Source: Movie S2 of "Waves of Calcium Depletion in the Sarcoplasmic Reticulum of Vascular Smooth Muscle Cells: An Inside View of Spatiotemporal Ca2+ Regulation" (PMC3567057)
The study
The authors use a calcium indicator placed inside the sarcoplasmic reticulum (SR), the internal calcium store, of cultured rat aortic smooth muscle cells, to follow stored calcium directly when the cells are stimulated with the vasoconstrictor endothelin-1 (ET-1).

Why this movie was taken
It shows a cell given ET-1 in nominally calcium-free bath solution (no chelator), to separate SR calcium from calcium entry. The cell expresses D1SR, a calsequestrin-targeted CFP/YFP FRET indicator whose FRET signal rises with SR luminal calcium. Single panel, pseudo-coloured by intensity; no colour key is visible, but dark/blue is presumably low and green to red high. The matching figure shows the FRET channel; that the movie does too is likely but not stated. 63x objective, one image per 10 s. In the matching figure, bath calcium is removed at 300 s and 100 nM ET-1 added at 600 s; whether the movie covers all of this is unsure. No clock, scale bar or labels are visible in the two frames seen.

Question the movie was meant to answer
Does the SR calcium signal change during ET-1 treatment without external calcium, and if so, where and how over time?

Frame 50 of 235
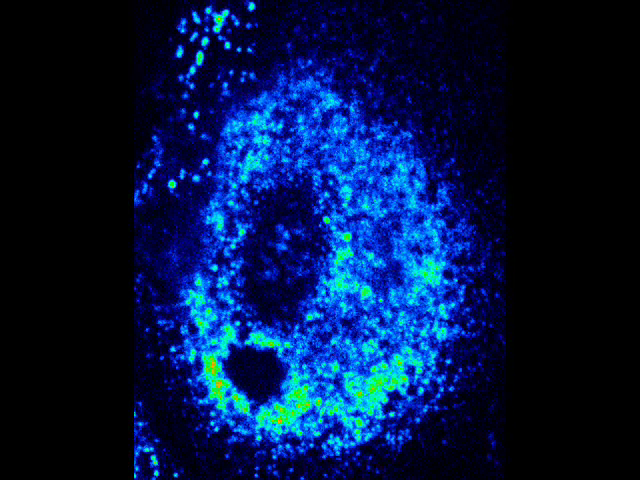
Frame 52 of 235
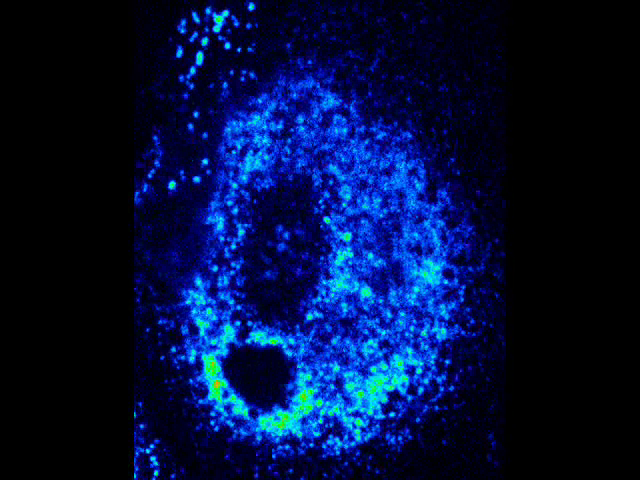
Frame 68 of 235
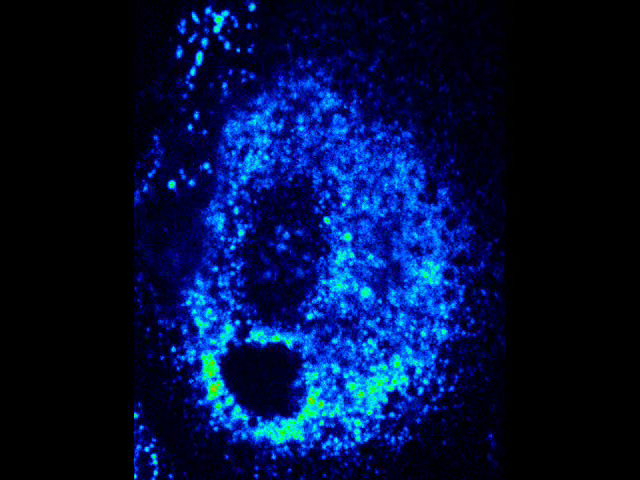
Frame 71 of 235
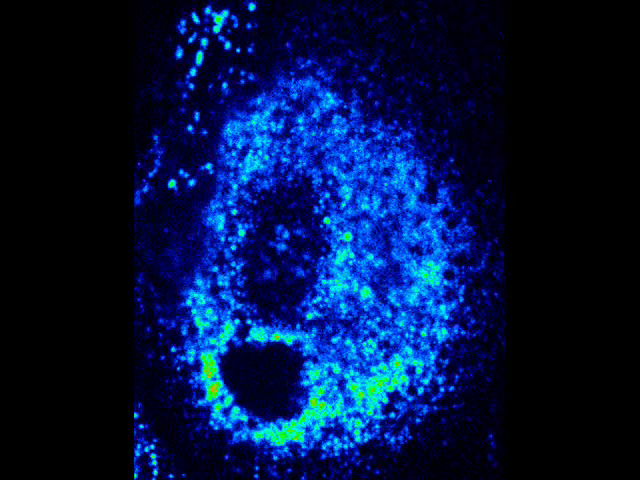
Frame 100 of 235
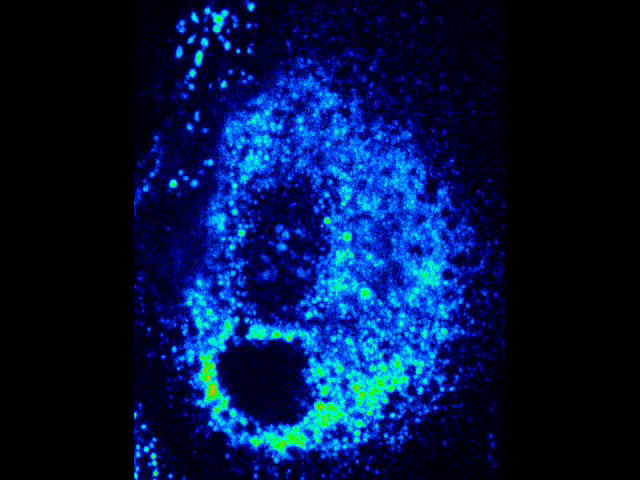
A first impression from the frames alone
SR that goes dark appears to be pushed aside rather than emptied in place. Between frames 34 and 40 a sharp gap opens inside an SR-rich patch. Bright puncta seem to move outward with its margin into a strengthened rim instead of fading where they lay. The strong puncta at the patch's edge-facing side at frame 34 have likely counterparts in the rim at frames 40-50, and the dense cluster nearest the cell edge sits closer to that edge by frames 67-87. My notes found that regional signal fell only a few percent, although the final gap area had held about a quarter of it. A store-depletion front should leave dim but stationary SR and should not move landmarks. A rapidly swelling vacuole, perhaps a dilated SR cisterna, an endosome or a water-filled compartment, would fit better. If so, a loss of SR indicator signal read as calcium depletion could really be loss of SR from that place. The alternative is emptying with calcium recaptured by the rim. Matching puncta across 10 s steps is uncertain.

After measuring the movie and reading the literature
Dark "calcium wave" pushes the calcium store aside
In both cells that could be measured, the dark patch published as a wave of calcium emptying opens like a swelling bubble, moving the nearby calcium store outward rather than only dimming it in place; what the dark space is remains untested.

What could not be tested comes first. No movie shows CFP, YFP, transmitted light or depth for a gap, so the identity of the dark space, its trigger, and whether calcium also fell inside are open. Two cells, one gap each, could be measured.

Cells store calcium in the sarcoplasmic reticulum (SR). The source paper follows it with a luminal FRET indicator and describes, after endothelin-1 in calcium-free bath, a dark area that spreads and stops: a 'depletion wave'. The first reader suspected SR was pushed aside.

The motion is there in 2 of 2 cells. The opening in S2 is one 10 s step. Across it, SR 30-45 px from the gap centre moved outward a median 3.2 px; control pairs and emptying simulated in place gave about zero. In S3 the same measurement gave 2.9 px, against 0.1 px for the simulation. Later steps continue it: an S2 punctum moved 28 px with the rim while distant SR stayed still; in S3 puncta on both sides moved about 27 px each, and the nuclear boundary moved inward about 13 px after opening, with the nucleolus-like spot fixed. Calcium loss alone would not be expected to dent a nucleus.

Several measurements cut the other way. SR spread one image before the gap appeared in S2 but not in S3. Regional signal was nearly kept at first in S2, but later fell by about a fifth; in S3 it fell by 27% and finally 45%. Displacement therefore does not account for all lost signal; movement out of focus, dilution or real calcium loss may add to it. Beyond 45 px a simple push fits worse than no motion, so the effect is local. In Fig. 6B, ER-Tracker fills the gap. That region was already indicator-poor and dye-positive, so intact SR is not proven, but a plain hole is less likely and a ballooned cisterna more so. Xestospongin C suppressed the ratio drop (Fig. 7), so any swelling must depend on IP3 receptors or on the drug's other effects.

All twelve figures were viewed. The text never mentions displacement, and states SR structure stayed intact. Figs 8A, 11B and 12 nevertheless plot bands that bend with the margin.

I conclude that displacement is the main cause of the moving margin in these two cells (about 88%), and that a swelling vacuole or cisterna is the likeliest, but inferred, cause (about 70%). The nearest paper is the source itself; vacuole swelling is well known elsewhere. New is the measured motion and its consequence for reading this wave. A CFP image of the gap would decide most of it.

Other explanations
1. Emptying in place with recapture at the rim (authors). For: ratio falls to the thapsigargin level (Fig. 4), ER-Tracker in gap, xestospongin block. Against: in both cells landmarks move and the simulation does not; a dent in the nuclear boundary (S3). As sole cause about 5%.
2. Displacement plus real loss: an SR/ER cisterna balloons, diluting indicator and perhaps losing calcium. Fits motion, ER-Tracker in the gap and the late signal loss. About 35%, within the 70%.
3. Endosomal, lysosomal, Golgi or macropinocytic vacuole. Fits D1SR absence and perinuclear start; no marker. About 35%, within the 70%.
4. Hole through the cell (dewetting). Fits round, fast, slowing opening. Against: described after RhoA inhibition and mainly at the thin periphery (PMC10959525); ER-Tracker fills the Fig. 6B gap. About 12%.
5. Local contraction or retraction of SR away from a spot, without a compartment. Would move puncta too; a dented nucleus is less expected. About 8%.
6. Light damage or calcium-free stress as trigger instead of ET-1: not testable here.
7. Drift, focus, compression: rejected for the motion. Out-of-plane movement may explain part of the lost signal.

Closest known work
Nearest: PMC3567057 (source, opened): the same events, read as calcium depletion. New: the measured outward motion in both movies and the test against in-place emptying.
PMC10803372 (opened in passages): reversible osmotic swelling of late endosomes/lysosomes after PIKfyve/p38 block. Same kind of void; other cells and trigger, hours; no SR calcium.
PMC7873879 (opened in passages): paraptosis review, ER dilation linked to calcium release via IP3R and osmotic water entry. Same possible route; slower, cell-death setting.
PMC10959525 (opened in passages): transcellular macroapertures, 10-20 µm. Similar opening; different cell, cause and site.
PMC4303308 (search opening only, not opened): calcium influx and endocytic vacuoles in pancreatic acinar cells; opposite calcium condition.
Nine searches found no re-reading of the depletion wave and no ET-1 vacuole report in smooth muscle; they cover open titles and abstracts only, and citing papers could not be listed. Vacuolation displacing organelles is known in general; only its application to this published wave is left as new.

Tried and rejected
Drift/focus. Edge-matching artefact: simulated in-place emptying gives 0.64-0.73 px at the margin and at most 0.1 px beyond 30 px in both cells. Whole-cell brightness jumps normalised. Simple 2-D incompressible push over-predicts beyond 45 px. Automatic S3 gap area failed after merging with off-cell dark, and threshold nuclear-top readings at x 310 and 345 were unreliable. S3 envelope match across 37-45 is ambiguous (corr 0.47-0.69), so only later motion is counted. Signal conservation as an argument was weakened: it fails in S3. Early spread as a general feature was dropped: absent in S3. My earlier idea that it explains the pre-wave rise is withdrawn as a claim.

